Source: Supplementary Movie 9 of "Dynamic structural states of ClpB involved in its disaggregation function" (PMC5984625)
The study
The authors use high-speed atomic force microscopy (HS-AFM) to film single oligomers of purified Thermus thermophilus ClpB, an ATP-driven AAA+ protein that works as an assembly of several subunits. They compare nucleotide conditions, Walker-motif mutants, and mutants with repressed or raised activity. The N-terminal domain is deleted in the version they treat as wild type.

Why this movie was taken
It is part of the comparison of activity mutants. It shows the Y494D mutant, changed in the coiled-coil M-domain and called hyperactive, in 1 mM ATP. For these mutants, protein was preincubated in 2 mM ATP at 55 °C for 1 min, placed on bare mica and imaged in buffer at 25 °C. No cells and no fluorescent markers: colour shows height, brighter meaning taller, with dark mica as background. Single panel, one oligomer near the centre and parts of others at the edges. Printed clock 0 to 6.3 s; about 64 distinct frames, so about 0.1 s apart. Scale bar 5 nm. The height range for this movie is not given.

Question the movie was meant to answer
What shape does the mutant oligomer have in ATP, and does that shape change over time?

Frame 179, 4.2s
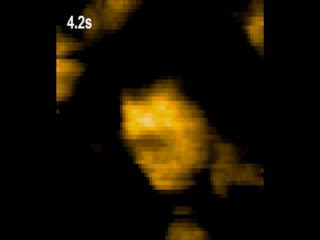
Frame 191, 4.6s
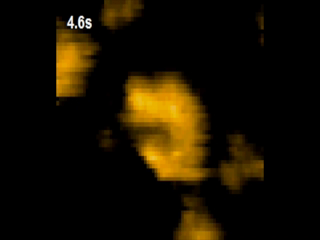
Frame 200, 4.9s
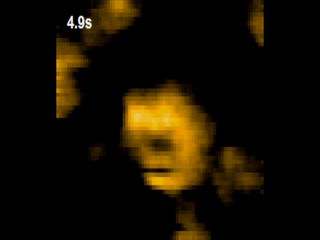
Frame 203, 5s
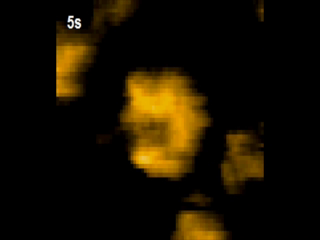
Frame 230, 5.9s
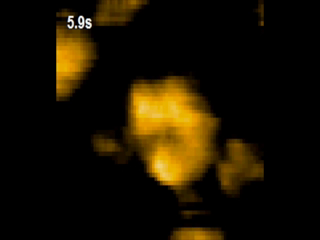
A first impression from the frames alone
Flattening at 3.8-3.9 s coincides with loss of swivelling: two dynamic regimes rather than one continuously flexible shape. Seen: up to 3.7 s the oligomer is an open arc with a tall ridge and repeatedly turns by tens of degrees. From 3.8-3.9 s the ridge breaks up and the summit stays lower. The arm side then keeps nearly the same orientation to 6.3 s while the particle becomes ring-like, so height, plan shape and swivelling change together. Inference: the de-repressed assembly may have a staggered, loosely held open state and a flatter, nearly closed and stiffer state. Alternatively, the particle may simply have seated more fully on mica, which would both flatten and anchor it. The notes record the height drop but do not link it to the end of swivelling.

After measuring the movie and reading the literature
A rocking open ring flattens and steadies once
In one switch of one mutant ClpB assembly, a tall open arc that had been rocking by tens of degrees became lower, rounder and about two to three times steadier in orientation, although the same tall arc had also been fairly steady for its first 0.7 s.

ClpB rings pull proteins out of aggregates, and the Y494D change in the M-domain coil makes them burn ATP fast. The authors film one such oligomer and cite the movie as evidence that its open rings basically do not close. The first reader noticed that halfway through it flattens and stops swivelling.

The limits come first. This is one switch in one molecule, and four non-mutant movies gave no clear repeat. The oligomer was also tall and fairly steady for its first 0.7 s (rotation steps of 6-12 degrees), so being tall does not by itself mean rocking. Its sliding relative to neighbours hardly fell after the switch (6.4 to 5.8 pixels), which speaks against firm anchoring, and the neighbours' images became slightly steadier too.

The before-and-after change itself is there. On an uncalibrated height scale the summit drops at 3.8 s; streaked frames aside, the highest later frame barely overlaps the lowest earlier one. Area grows by 11% with integrated signal unchanged, as expected if the same protein spread out and lost no subunit. At low contours the outline becomes rounder at 3.9 s, while a high contour still cuts an open C, so a low seam remains.

Rotation also falls. From 0.9-3.7 s to 3.9-6.3 s the angular spread drops from 12-15 to 4.5-7 degrees, and frame-to-frame steps shrink 1.8 to 3.6 fold (block-shuffle p 0.001-0.007, at a split chosen after viewing). Added rotations were recovered in the later frames, so the rounder shape does not hide turning, and rotation beats scan shear in 26 of 29 earlier frames. The angle change is placed at 3.8 or 3.2 s depending on the reference.

The best reading is that a staggered open arc levelled into a flatter, nearly closed ring with a seam. That is inferred from shape; its cause, any role of ATP, and any stiffening are untested. The coincidence with the end of rocking may be a real link or chance.

The authors report that Y494D rarely closes and show another molecule closing and reopening (Supplementary Fig. 16c). They do not describe the second half of this movie, and suggest that distorted closed Y494D rings are too brief to film clearly; here a ring-like, seamed form fills the last 25 frames. Another AAA+ ring, Abo1, also opens and closes under HS-AFM. So the kind of event is known. What remains new is this one case and a tentative link to rocking.

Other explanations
1. Seating on mica without a specific internal change: about 0.15. For: flatter, same integrated signal, less rotation. Against: translation relative to neighbours falls only from 6.4 to 5.8 px RMS, and the lower end later rises. Contact with mica is not measured.

2. Tip or scan-condition change: about 0.1. For: neighbour correlation rises 0.84 to 0.89, in four of five neighbours separately. Against: none of five neighbours has a height change point at 3.8-3.9 s (2.1, 4.3, 4.6, 5.0, 5.8 s; R2 at most 0.34); row-edge jitter changes little (2.9/2.3 to 2.0/2.3). Neighbours are cropped.

3. Unrelated coincidence of a shape change with the end of a noisy spell. This concerns only the link with rocking, and is a serious rival to it: the tall arc was steady at 0-0.7 s. The fall in rotation step is itself unlikely under block shuffling (p 0.001-0.007 from 0.9 s), but the split was chosen after seeing the data and there is one event.

4. Subunit loss or gain: about 0.05, against constant integrated signal.

5. Scan shear from lateral motion: about 0.05; rotation fits better in 26 of 29 early frames.

6. Rounder shape hiding rotation: about 0.03, contradicted by injected rotations.

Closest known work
Nearest: PMC5984625 (source; opened). Same: Y494D oligomers in ATP, rare open-closed switching shown for another molecule. Differs: Movie 9 is cited as basically not closing, with no measure of rocking. Left as new: this one flattening in Movie 9, lasting to the end of the film (25 frames), and the accompanying drop in rotation.

PMC6917787 (opened, passages): Abo1, another AAA+ ring filmed by HS-AFM on APTES-treated mica, opens and closes in ATP as blades drop; different protein, no link to whole-particle turning in the passages read.

PMC8376356 (opened, passages): 3D models from twelve static images of the ClpB dataset; no mobility analysis in the passages read.

PMC6593972 (opened, passages): cryo-EM of de-repressed ClpB-K476C as closed, spirally distorted, substrate-bound rings; no surface dynamics.

PMC8442866, PMC4023160: search results only, not opened.

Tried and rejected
Two regimes set by height: rejected as stated, since the tall arc is steady at 0-0.7 s. Better anchoring to mica: not supported, translation hardly falls. Ridge-axis angle after 3.8 s: unusable (SD 50 deg). Azimuthal rim minimum as a closure measure: unchanged (91 to 86), so full closure is not claimed. The paper's 0.68 circularity cut: not transferable, as my contour already puts 20 of 29 early frames above it. Searches returned no paper on this link; they match titles and abstracts only.

